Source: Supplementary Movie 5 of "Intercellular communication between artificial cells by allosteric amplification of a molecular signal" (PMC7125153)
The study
The authors build cell-free communities of giant unilamellar vesicles (GUVs) as artificial cells. "Sender" and "Receiver" vesicles are loaded with enzymes and are meant to exchange small molecules. Charged molecules such as AMP do not readily cross a lipid bilayer, so the pore-forming protein alpha-haemolysin (αHL, from Staphylococcus aureus) is added to the solution outside the vesicles.

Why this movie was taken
It is a test of αHL on GUVs filled with a dye, without the signalling enzymes being described as present. No living cells are filmed. Membranes are 70/30 DOPC/cholesterol with 0.06% of the red lipid dye DOPE-Lissamine Rhodamine B (red). Calcein, a small water-soluble green dye, was loaded inside at 1.0 mM (green). αHL was used at 33 µg/ml. The movie is a single panel, a red and green overlay, 59 frames. Frame interval, total duration, scale and the exact moment of αHL addition relative to the first frame are not given.

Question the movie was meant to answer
In the presence of αHL, does the calcein signal inside the vesicles change over time, when, and how similarly from one vesicle to another?

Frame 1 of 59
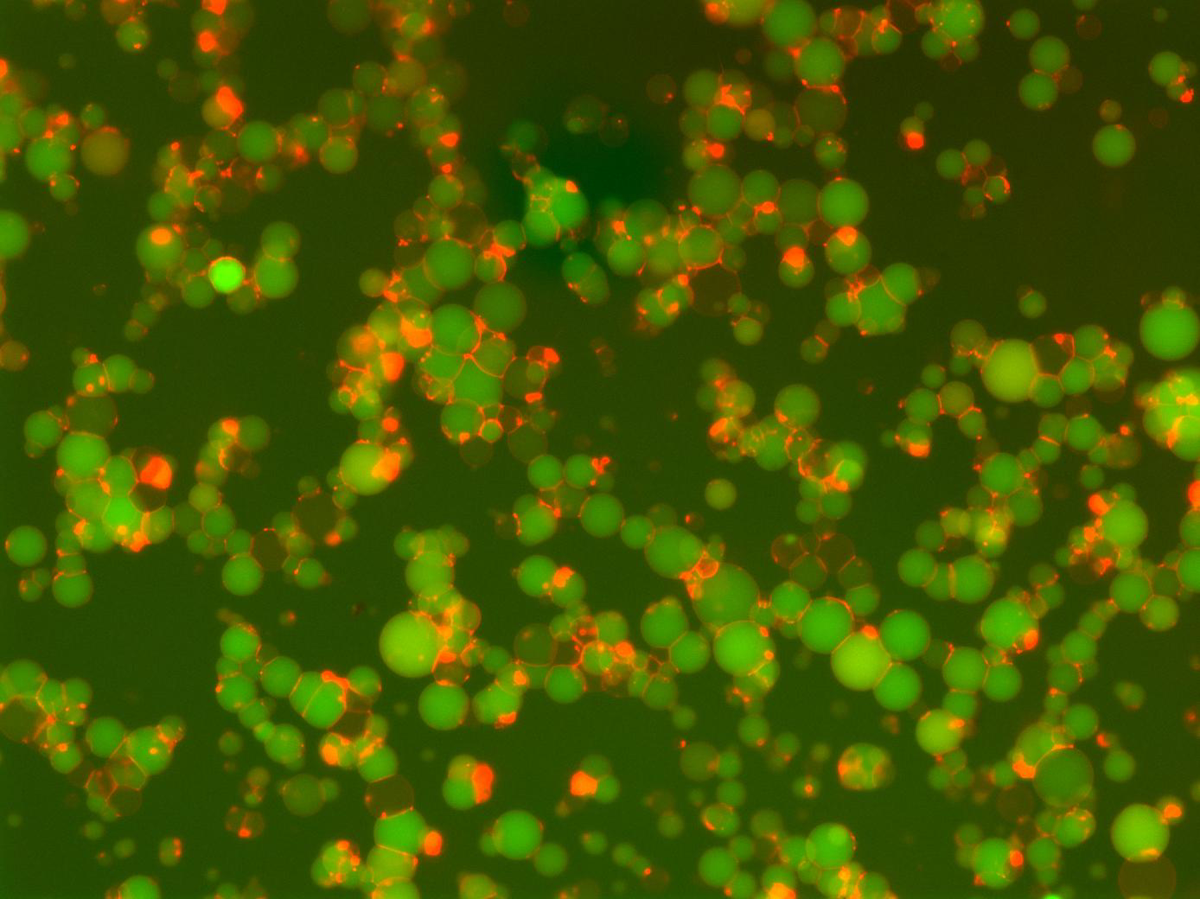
These giant vesicles are minimal cells: a DOPC/cholesterol bilayer, marked by rhodamine-lipid, encloses a watery lumen loaded with calcein. Calcein is small but multiply charged, so an intact bilayer should hold it in. αHL changes that: in other work, soluble monomers bind the membrane, assemble into a ring of usually seven, and insert a β-barrel about 1.4 nm wide at its narrowest. Calcein and AMP can pass through, while enzymes stay trapped. The experiment therefore uses calcein as a stand-in for a small charged signal, and a falling lumen signal would report its escape.

At this moment most vesicles still retain calcein, their lumens standing clearly above the surrounding solution. Neighbours adhere in chains and clusters, pressing into flat shared walls that remain two separate compartments, and bright lipid-rich clumps cling to many of them. A minority already have lumens about as dim as the outside, yet keep a complete rhodamine-lipid outline. They may have leaked early or never have been well loaded; one frame cannot tell. Filled vesicles also differ in brightness, partly because thicker ones contribute more light in what looks like a widefield image, so each vesicle is best compared with its own starting level.

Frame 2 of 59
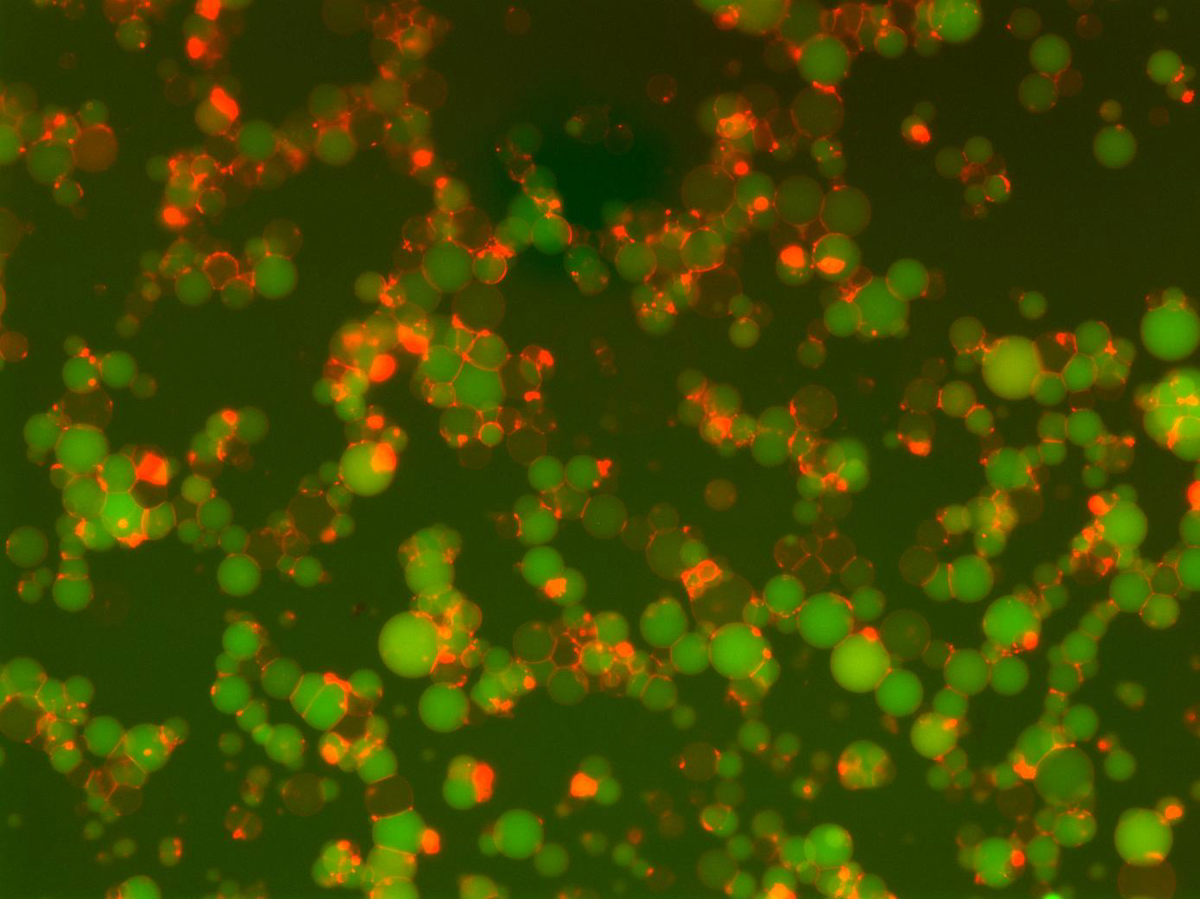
Calcein is now escaping from some vesicles but not from others. Several that were well filled, mostly in the upper and central clusters, have dropped to near the level of the surrounding solution, while close neighbours of similar size stay bright and most vesicles in the lower part have barely changed. Bleaching would dim them all alike, so this points to differences in permeability between individual membranes.

The emptied vesicles remain round, with complete rhodamine-lipid outlines, and a few are only partly dimmed. Both fit outflow through small pores in an intact bilayer better than bursting, and make early leakage a more plausible origin for the vesicles already dim at the start. Probably αHL reached or assembled on these membranes first. The upper clusters also shifted, so flow may have delivered protein unevenly, though that is a guess. The exceptionally bright vesicle on the upper left seems to have lost its whole load: an empty, similar-sized ring with a thick rhodamine-lipid rim, slightly angular where neighbours press on it, lies where it was. The cluster shifted, so identity is probable rather than certain, but draining fits better than drifting away.

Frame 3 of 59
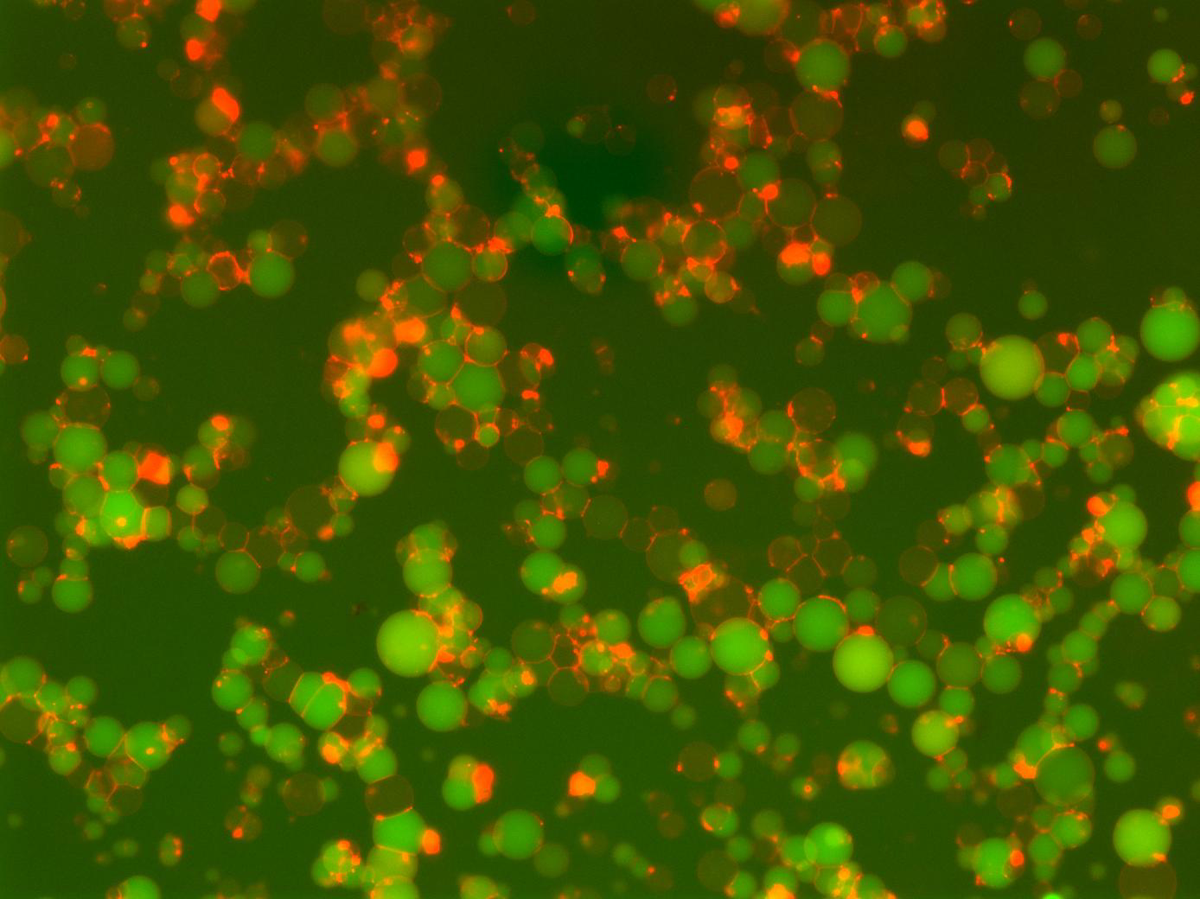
Calcein escape goes on one vesicle at a time. In the isolated pair on the upper right, the lower vesicle has lost most of its dye while the one touching it stays bright. Others have faded at the far left edge, in the lower-left chain and in the central clusters. Touching partners evidently still behave as separate compartments, each with its own permeability.

The newly emptied vesicles keep their round rhodamine-lipid outlines, which again favours pores over rupture. One αHL pore would drain a cell-sized vesicle slowly, so a large loss within one interval probably needs many pores, though the interval is unknown. A few vesicles are only partly dimmed, as expected if pore number differs between membranes.

Most vesicles in the lower half, including the largest bright ones, still hold their dye. Larger vesicles should empty more slowly at equal pore density, but some large ones are already dim, so size alone cannot explain the order. Uneven αHL delivery remains possible.

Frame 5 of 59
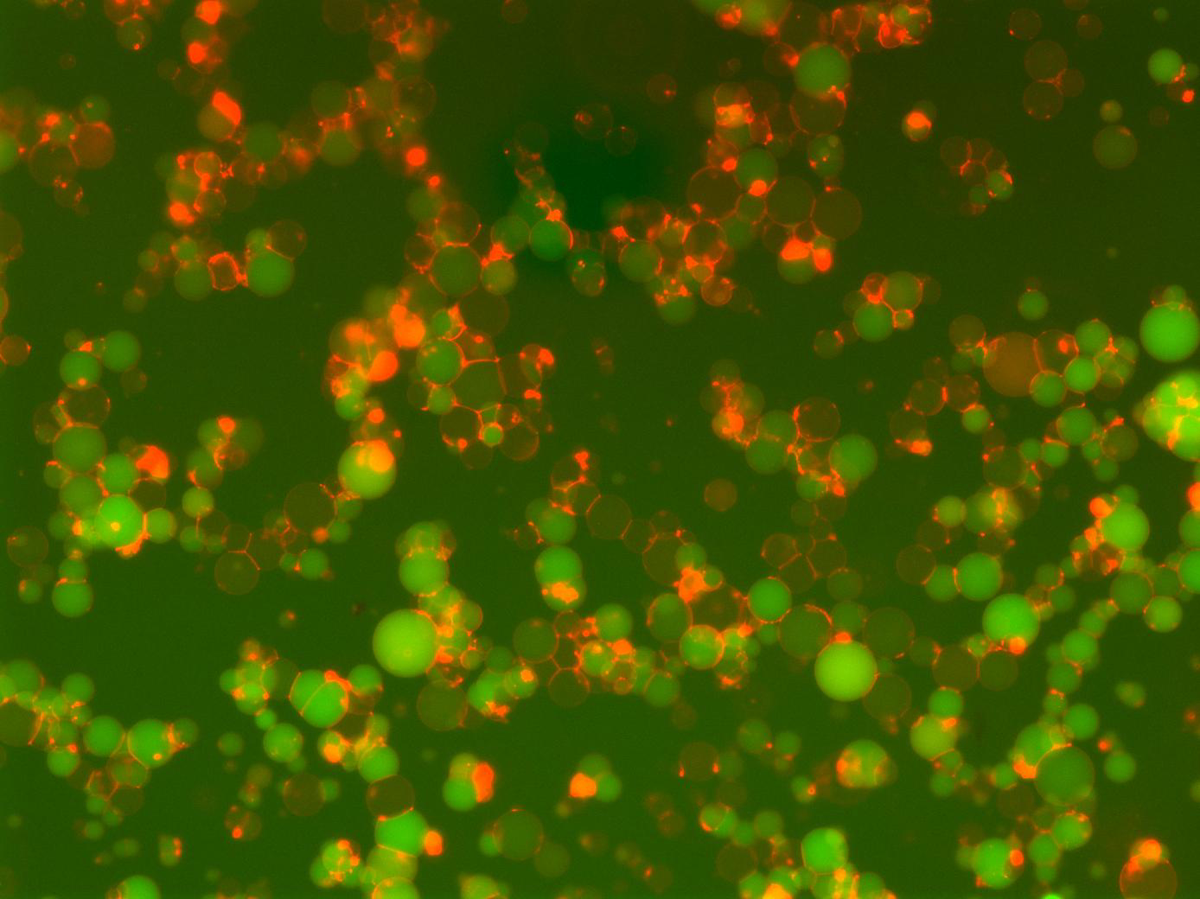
Calcein escape is spreading into large vesicles, and its course differs between them. In the central clusters and the lower chain, several dim stepwise over two frames while staying round, as expected for outflow through αHL pores. The large, previously bright vesicle on the right shows this best: its contrast over the solution falls by more than half by frame 4 and to about a sixth by frame 5, at constant diameter. A steep early fall that flattens is what diffusion through pores that stay open predicts. Its lipid-tinted body probably holds extra lipid, such as nested membranes, and its survival shows that calcein left without the vesicle being destroyed.

Other losses look different. A large filled vesicle disappears from the lower central chain and another from the upper-right cluster by frame 4, and a third disappears at the lower right between frames 4 and 5. Neighbours close into the vacated spaces; at the lower right, the lipid clump that was attached to the lost vesicle drops onto a neighbour that was already dim. They probably burst, although detachment is possible, so my earlier preference for pores over rupture cannot cover every loss. Osmotic swelling through pores or stress from adhesion might contribute.

Several large vesicles remain bright beside emptied partners, so permeabilisation is still unsynchronised.

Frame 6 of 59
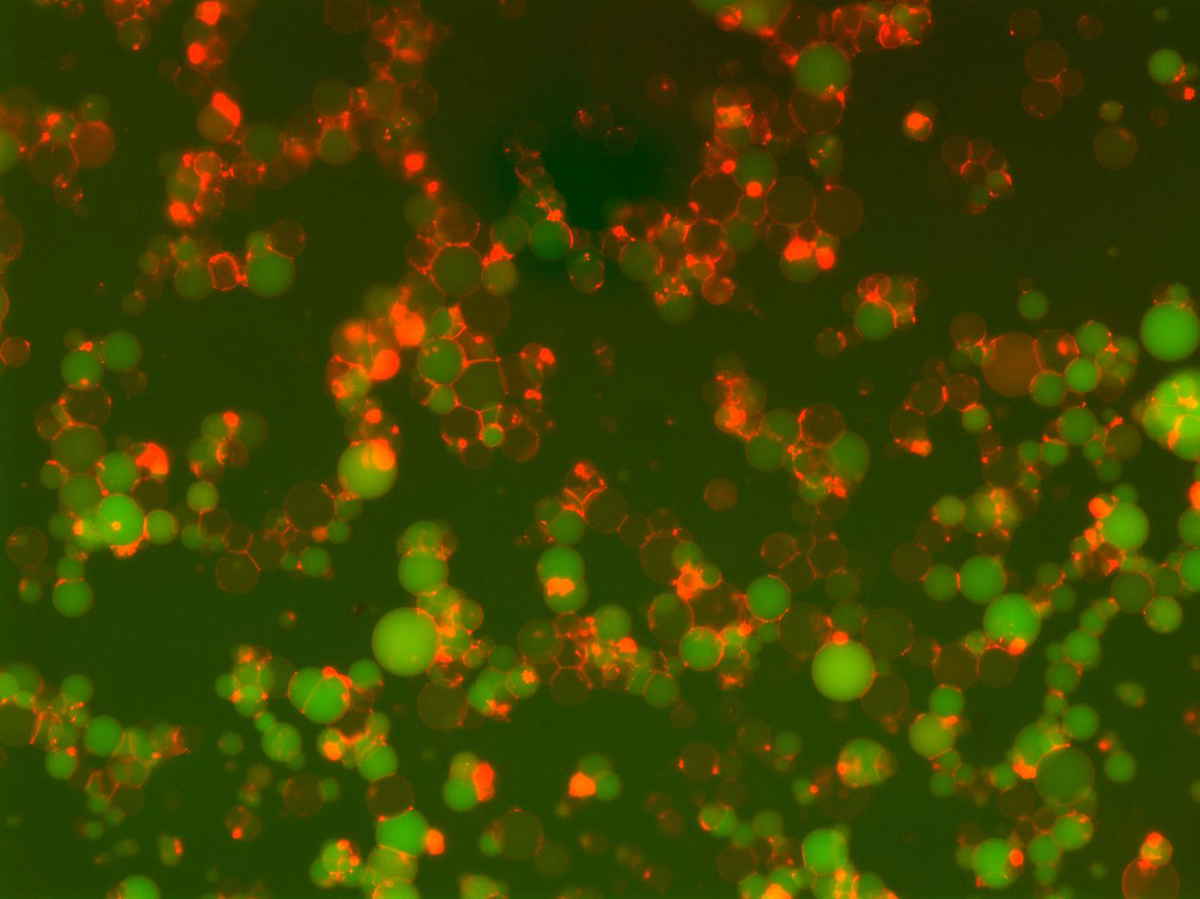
Calcein escape continues, but only a few vesicles cross from filled to empty in this interval. In the small cluster right of the upper centre, one vesicle loses nearly all its dye while the filled partner beside it keeps its own. The larger vesicle in the right-central cluster is only partly dimmed, consistent with slower outflow through fewer αHL pores. Pore formation therefore still seems to be decided membrane by membrane, with contact to a leaking neighbour not enough to drain a vesicle.

A large filled vesicle at the inner end of the lower-left chain is lost differently. It is round and bright at frame 5; at frame 6 only a fragmentary, dimmer lumen and displaced rhodamine-lipid remain at its place, while the filled vesicle next to it is unchanged. This looks like a collapse caught in progress rather than draining through an intact bilayer, although rapid rearrangement could add to the fragmented appearance.

The surrounding solution also looks slightly darker across much of the field, so small, shared dimming may reflect bleaching, illumination or dilution and should not be counted as leakage.

Most clusters hold their arrangement. Small vesicles in the central chain shift and their shared walls reorganise after one filled member disappears, but widespread bursting is not evident.

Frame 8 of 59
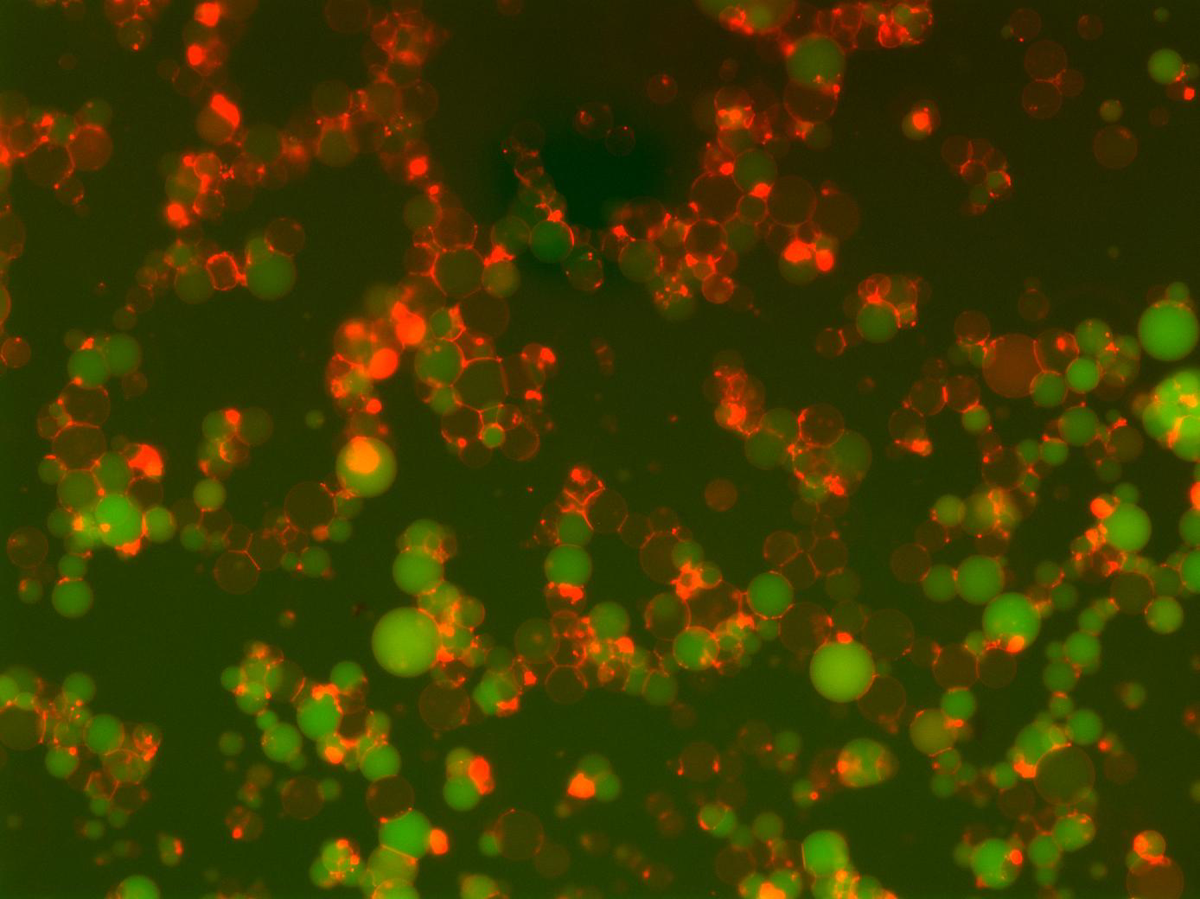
Vesicles are now losing calcein in two ways: gradual outflow and abrupt loss of a whole compartment. In the lower-left cluster, one member of a filled, flat-walled pair vanishes between frames 7 and 8, leaving scraps of rhodamine-lipid, while its partner stays bright and rounds up as if released from their contact. In the lower central chain, the filled vesicle beneath a lipid clump also disappears, and its neighbour again keeps its dye. Bursting is the likeliest cause, though the second could have detached. Either way, each survivor's own bilayer remained sealed to calcein.

Elsewhere a small isolated vesicle above the right-hand clusters fades to a faint intact outline, and vesicles in the left chain, the right-central cluster and the lower-right chain dim further without collapsing, as expected for αHL pores. The solution dims too, so part of this fading is shared.

Several of the largest bright vesicles remain filled, so the population is still far from uniformly permeable.

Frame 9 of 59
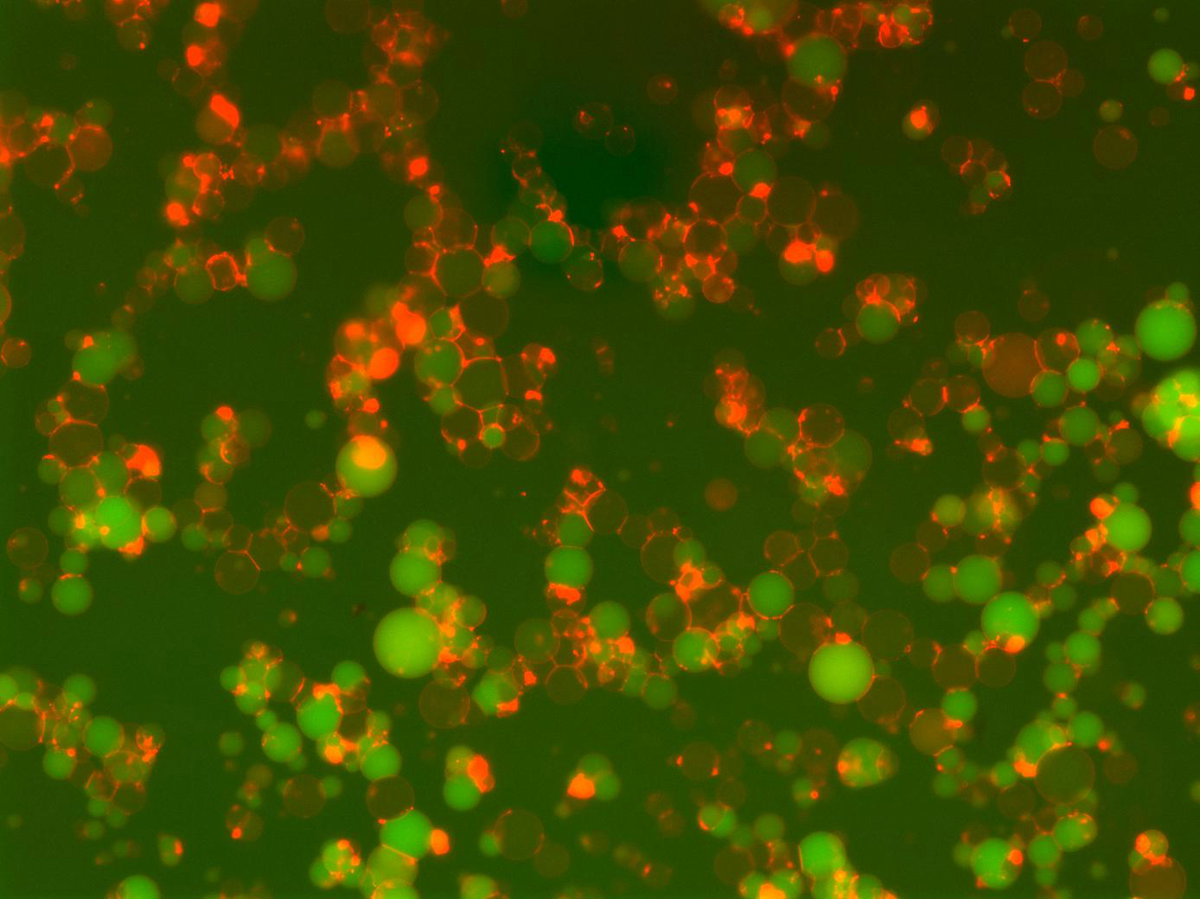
Calcein escape is sparse in this interval, with one clear new case: a small, well-filled vesicle at the lower end of the short cluster just right of the left-hand chain loses most of its dye between frames 8 and 9. Its round body stays in place among its neighbours, which fits outflow through αHL pores better than bursting. Its high surface-to-volume ratio would help it empty quickly once permeable, though small size alone does not explain why it leaked now.

In the left-hand chain, two filled vesicles that sat side by side now overlap, but both keep their calcein, so their adhesion rearranged without opening either lumen.

The surrounding solution brightens across the field, too evenly to come from one emptied vesicle. This weakens my earlier suggestion of bleaching or dilution for the shared dimming; fluctuating illumination or display scaling is more likely. The small vesicle faded against that rise, so its loss is real. The largest bright vesicles remain filled.

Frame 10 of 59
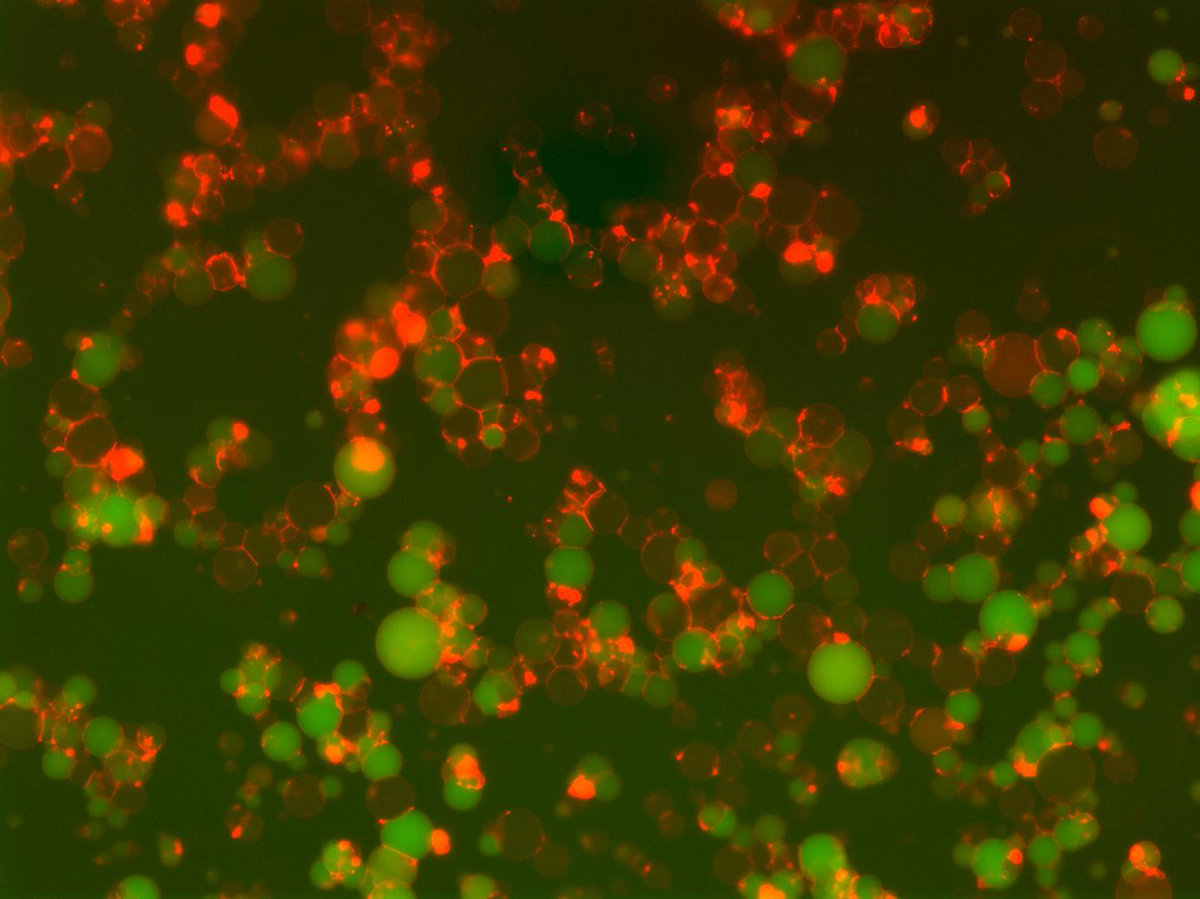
The left-hand chain is reorganising mechanically while its filled compartments stay sealed to calcein. The pair that began to overlap in the last frame has slid further, so that only one clear lumen outline shows. Measured against the solution, that lumen is about a fifth brighter than either was at frame 8, and the calcein signal of the pair as a whole is almost unchanged, so both loads are still there, stacked along the line of sight. Adhering vesicles can evidently pivot over one another without tearing or merging. Lower down, the chain draws together and its lipid clump shifts, yet the bright vesicle there keeps its dye. The neighbouring short cluster also pivots. Loss of a member could release adhesive tension and allow this, though flow is an alternative.

True outflow is limited. Two small vesicles beside the lower-left cluster fade in place, one leaving a faint round body, which fits draining through αHL pores. Their larger neighbours remain filled.

The solution dims again after its rise, supporting fluctuating illumination or display scaling, so slight dimming of other lumens is not evidence of leakage. The largest bright vesicles still retain calcein.

